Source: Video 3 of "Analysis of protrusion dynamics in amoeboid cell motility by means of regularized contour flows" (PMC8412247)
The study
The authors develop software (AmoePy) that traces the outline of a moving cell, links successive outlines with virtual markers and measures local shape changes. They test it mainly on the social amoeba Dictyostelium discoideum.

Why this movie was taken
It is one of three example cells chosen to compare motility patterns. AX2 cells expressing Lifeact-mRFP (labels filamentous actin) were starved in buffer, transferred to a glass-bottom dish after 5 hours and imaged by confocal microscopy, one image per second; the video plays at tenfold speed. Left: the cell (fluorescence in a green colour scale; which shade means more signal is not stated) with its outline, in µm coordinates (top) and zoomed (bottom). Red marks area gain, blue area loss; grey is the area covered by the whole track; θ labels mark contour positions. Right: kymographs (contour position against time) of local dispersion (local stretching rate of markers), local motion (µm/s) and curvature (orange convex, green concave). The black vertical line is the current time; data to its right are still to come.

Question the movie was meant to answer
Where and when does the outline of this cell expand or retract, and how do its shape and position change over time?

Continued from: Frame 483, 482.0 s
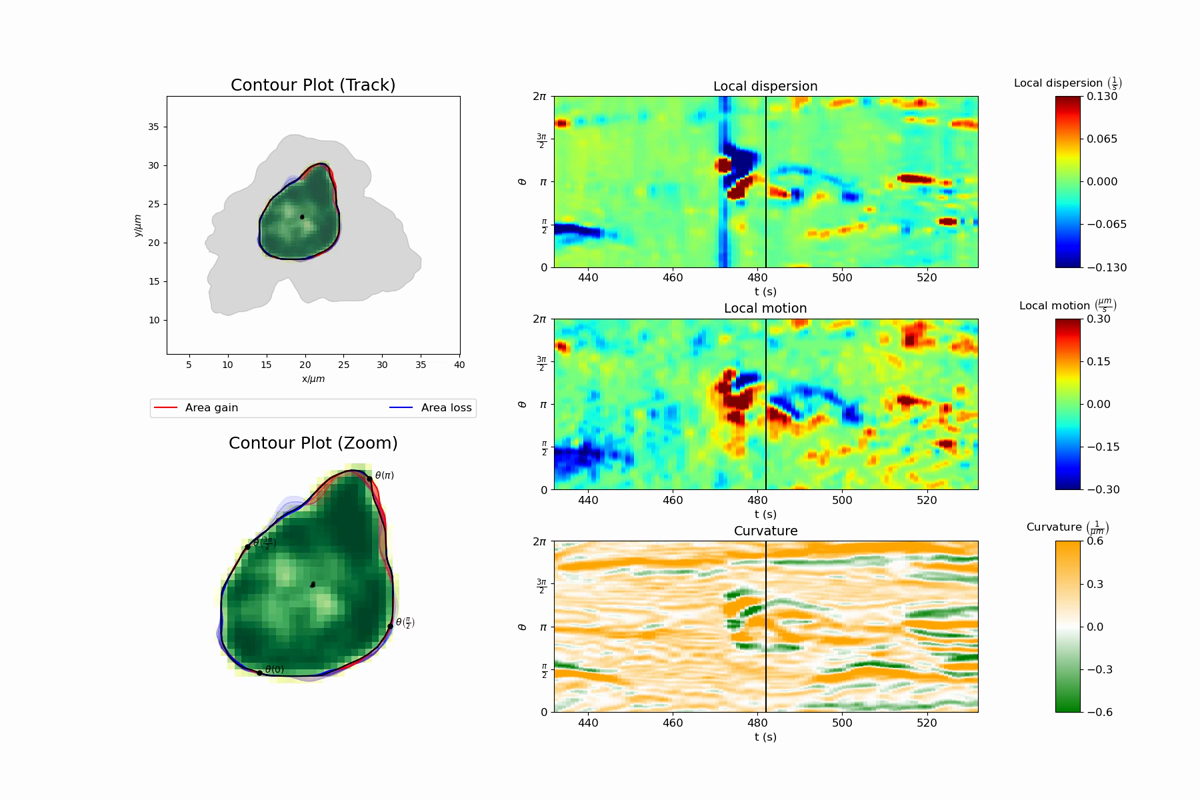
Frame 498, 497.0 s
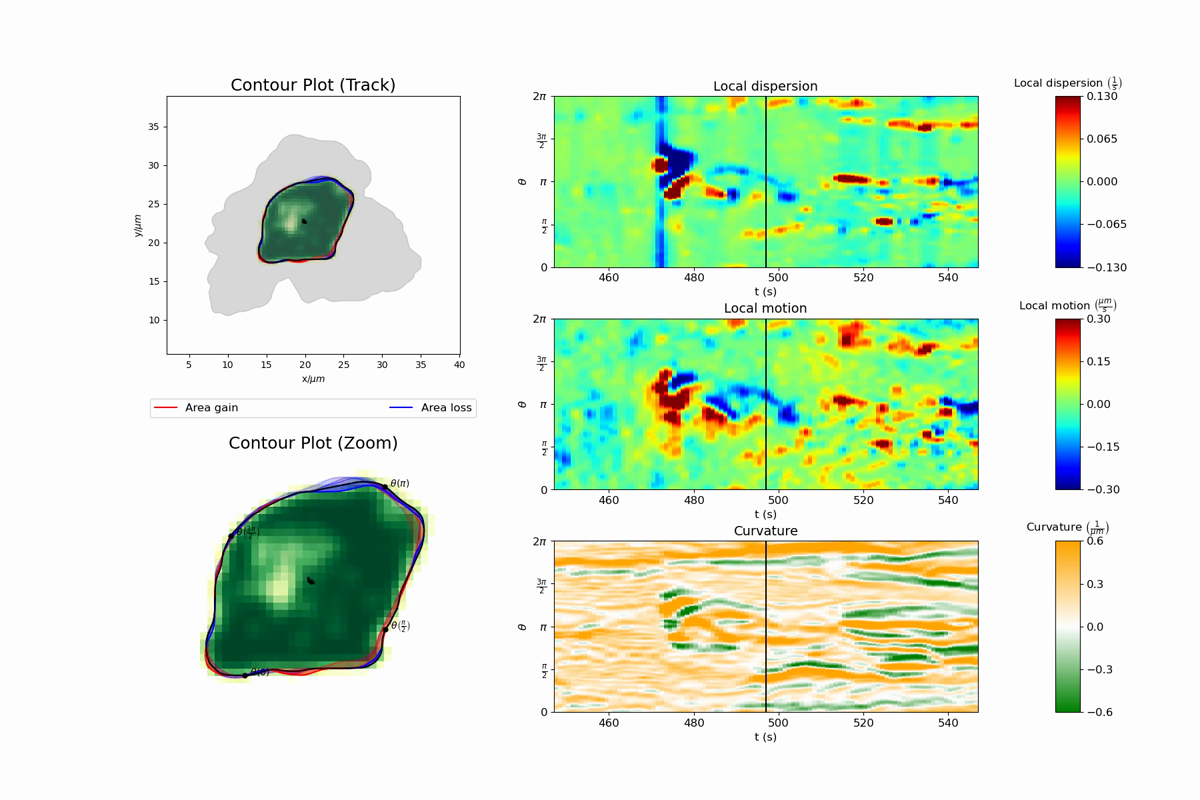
The cell loses the single front it had just gained and spreads into a squat, four-cornered shape with no clear winner. First the lobe's tip at θ(π) withdraws while advance slides down its θ(π/2)-facing flank, ending in a short knob at about 487 s. That knob stretches its contour, then is absorbed by 490 s with local shortening. Advance and retraction move along the contour together, so actin assembly probably shifted sideways as the older tip lost support. A second, blunter push at the same shoulder follows near 494 s.

Meanwhile the previously quiet opposite side becomes active: a modest corner forms beside θ(0) from about 484 s, and another sharpens below θ(π/2) after 492 s, still gaining area. The centroid moves under 1 µm, so this is reshaping, not travel; the polarity at 482 s was brief.

The scattered pale patches gather into one off-centre region, toward θ(3π/2). If pale means less Lifeact, organelles have probably regrouped away from the lobe, though focus could contribute.

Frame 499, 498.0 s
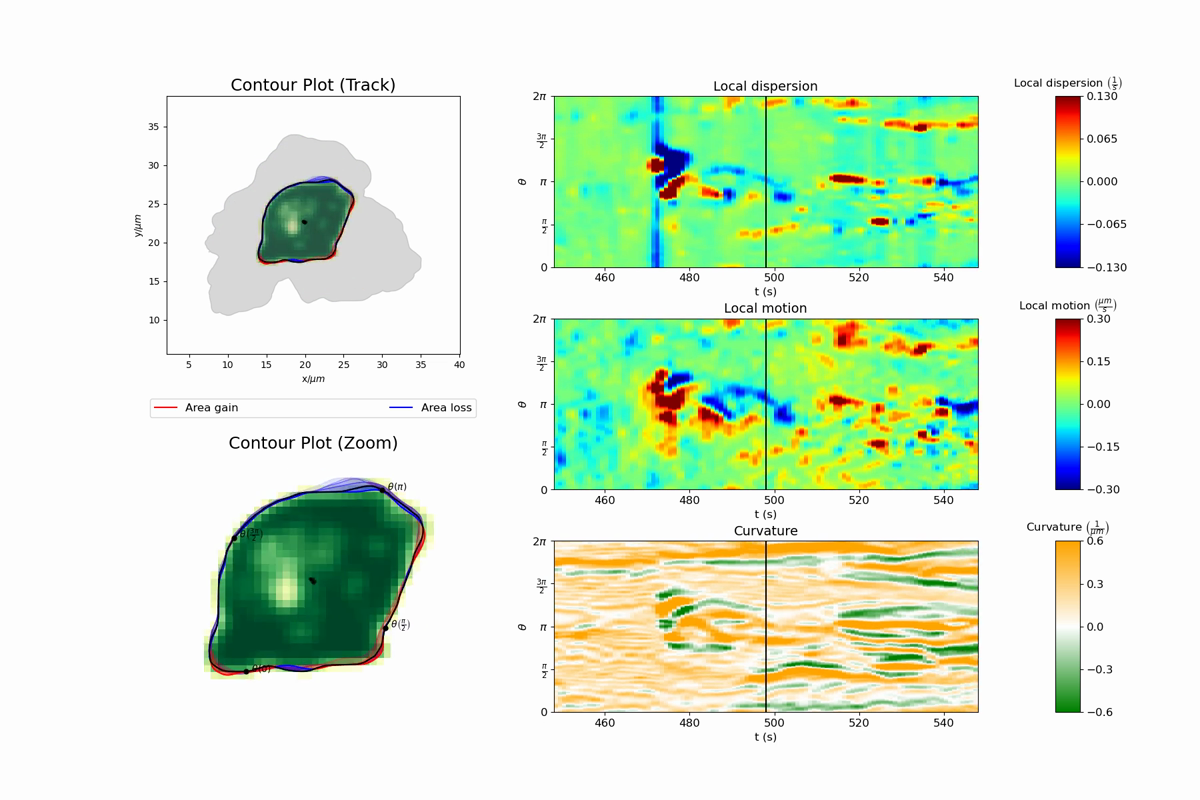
The cell keeps its squat, four-cornered shape over this one second, with no new front and no appreciable centroid movement. The old lobe continues to fade: the edge from θ(π) toward θ(3π/2) still loses area at roughly 0.1-0.2 µm/s, its contour shortening only mildly. This is probably slow withdrawal under cortical tension after actin assembly there declined, rather than a sudden loss of adhesion. Slight gains at the shoulder between θ(π) and θ(π/2) and at the θ(0) corner are too small to count as new pseudopods, so the contest remains unresolved.

The pale interior region stays where it was, off-centre toward θ(3π/2), although its paler extent shrinks somewhat. If pale means less Lifeact, the organelles have kept their place; so small a change in one second could be small organelles crossing the focal plane or frame-to-frame noise.

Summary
This starved Dictyostelium cell moves by trial and error: local protrusions, probably actin-driven, compete, and cortical tension, probably myosin-assisted, pulls in the losers. Two opposing pseudopods, growing together at first, lengthened the cell (0-41 s). One end won, split, and drew the cell about 4 µm along (104-133 s). The fork then collapsed near 138 s, and a new front grew from formerly quiet flank (152-193 s). The θ(π/2) corner surged and failed (198-220 s), and protrusion swept along the next front before all fronts withdrew (220-278 s). After about 20 s of rest, a new arm grew almost opposite the last corner (302-320 s), then became the trailing side by 372 s. Three corners competed until they withdrew one after another (372-450 s). A second pause, during which the outline still slowly shrank, ended in rapid protrusion near θ(π) (471-482 s), then a four-cornered shape without a winner (498 s). The cell reshaped extensively but finished only about 2-3 µm from its start.

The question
The movie answers it partly. It shows clearly where and when the outline changes: opposing bursts (41 s), polarised travel with a retracting rear (133 s), a new flank front (163 s), a former arm retracting while opposite corners advance (372 s), near-rounding (278, 450-471 s) and renewed protrusion (472-482 s). Expansion and retraction last seconds to tens of seconds and move among sites, so the centroid wanders with little net travel. Outlined area, near 150-190 µm² while the cell is spread, falls to about 100 and later 77 µm² when it compacts. Rates above 0.3 µm/s saturate (single tips reach about 1 µm/s), and the jumps at 138 and 472 s may reflect missed frames, focus or outline detection. The outline gives no height, adhesion or force, so causes remain inferred.

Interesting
1. The cell twice became compact and lacked any front for about 20 s (from 278 and 450 s), then repolarised. The first pause was nearly still; in the second the outline kept shrinking by about a sixth. This could reflect an excitable signalling network resetting, or a response to cAMP. The pauses are clear; their cause is uncertain. Longer recordings with Ras or PIP3 reporters, with and without controlled cAMP, would test this.

2. Advance often slid sideways from a failing tip to its neighbouring edge (238-245, 385-393, 482-487 s), suggesting travelling actin assembly. I am moderately confident of the shift, less so of the mechanism. TIRF imaging of Lifeact with an Arp2/3 or SCAR reporter, and Arp2/3 inhibition, would test it.

3. Interior patches, pale if pale means little Lifeact, change with cell shape. One persisted through most of the first pause and faded at 295-299 s, just before the new arm began; in the second compaction the pale area more than doubled as the outline shrank (450-470 s). The focal plane may cut a taller, organelle-rich cell, or vacuoles may rearrange or discharge. The first patch fluctuated without clear filling, so confidence in a contractile vacuole is low. A vacuole marker such as dajumin-GFP, z-stacks and osmotic shifts would distinguish these.

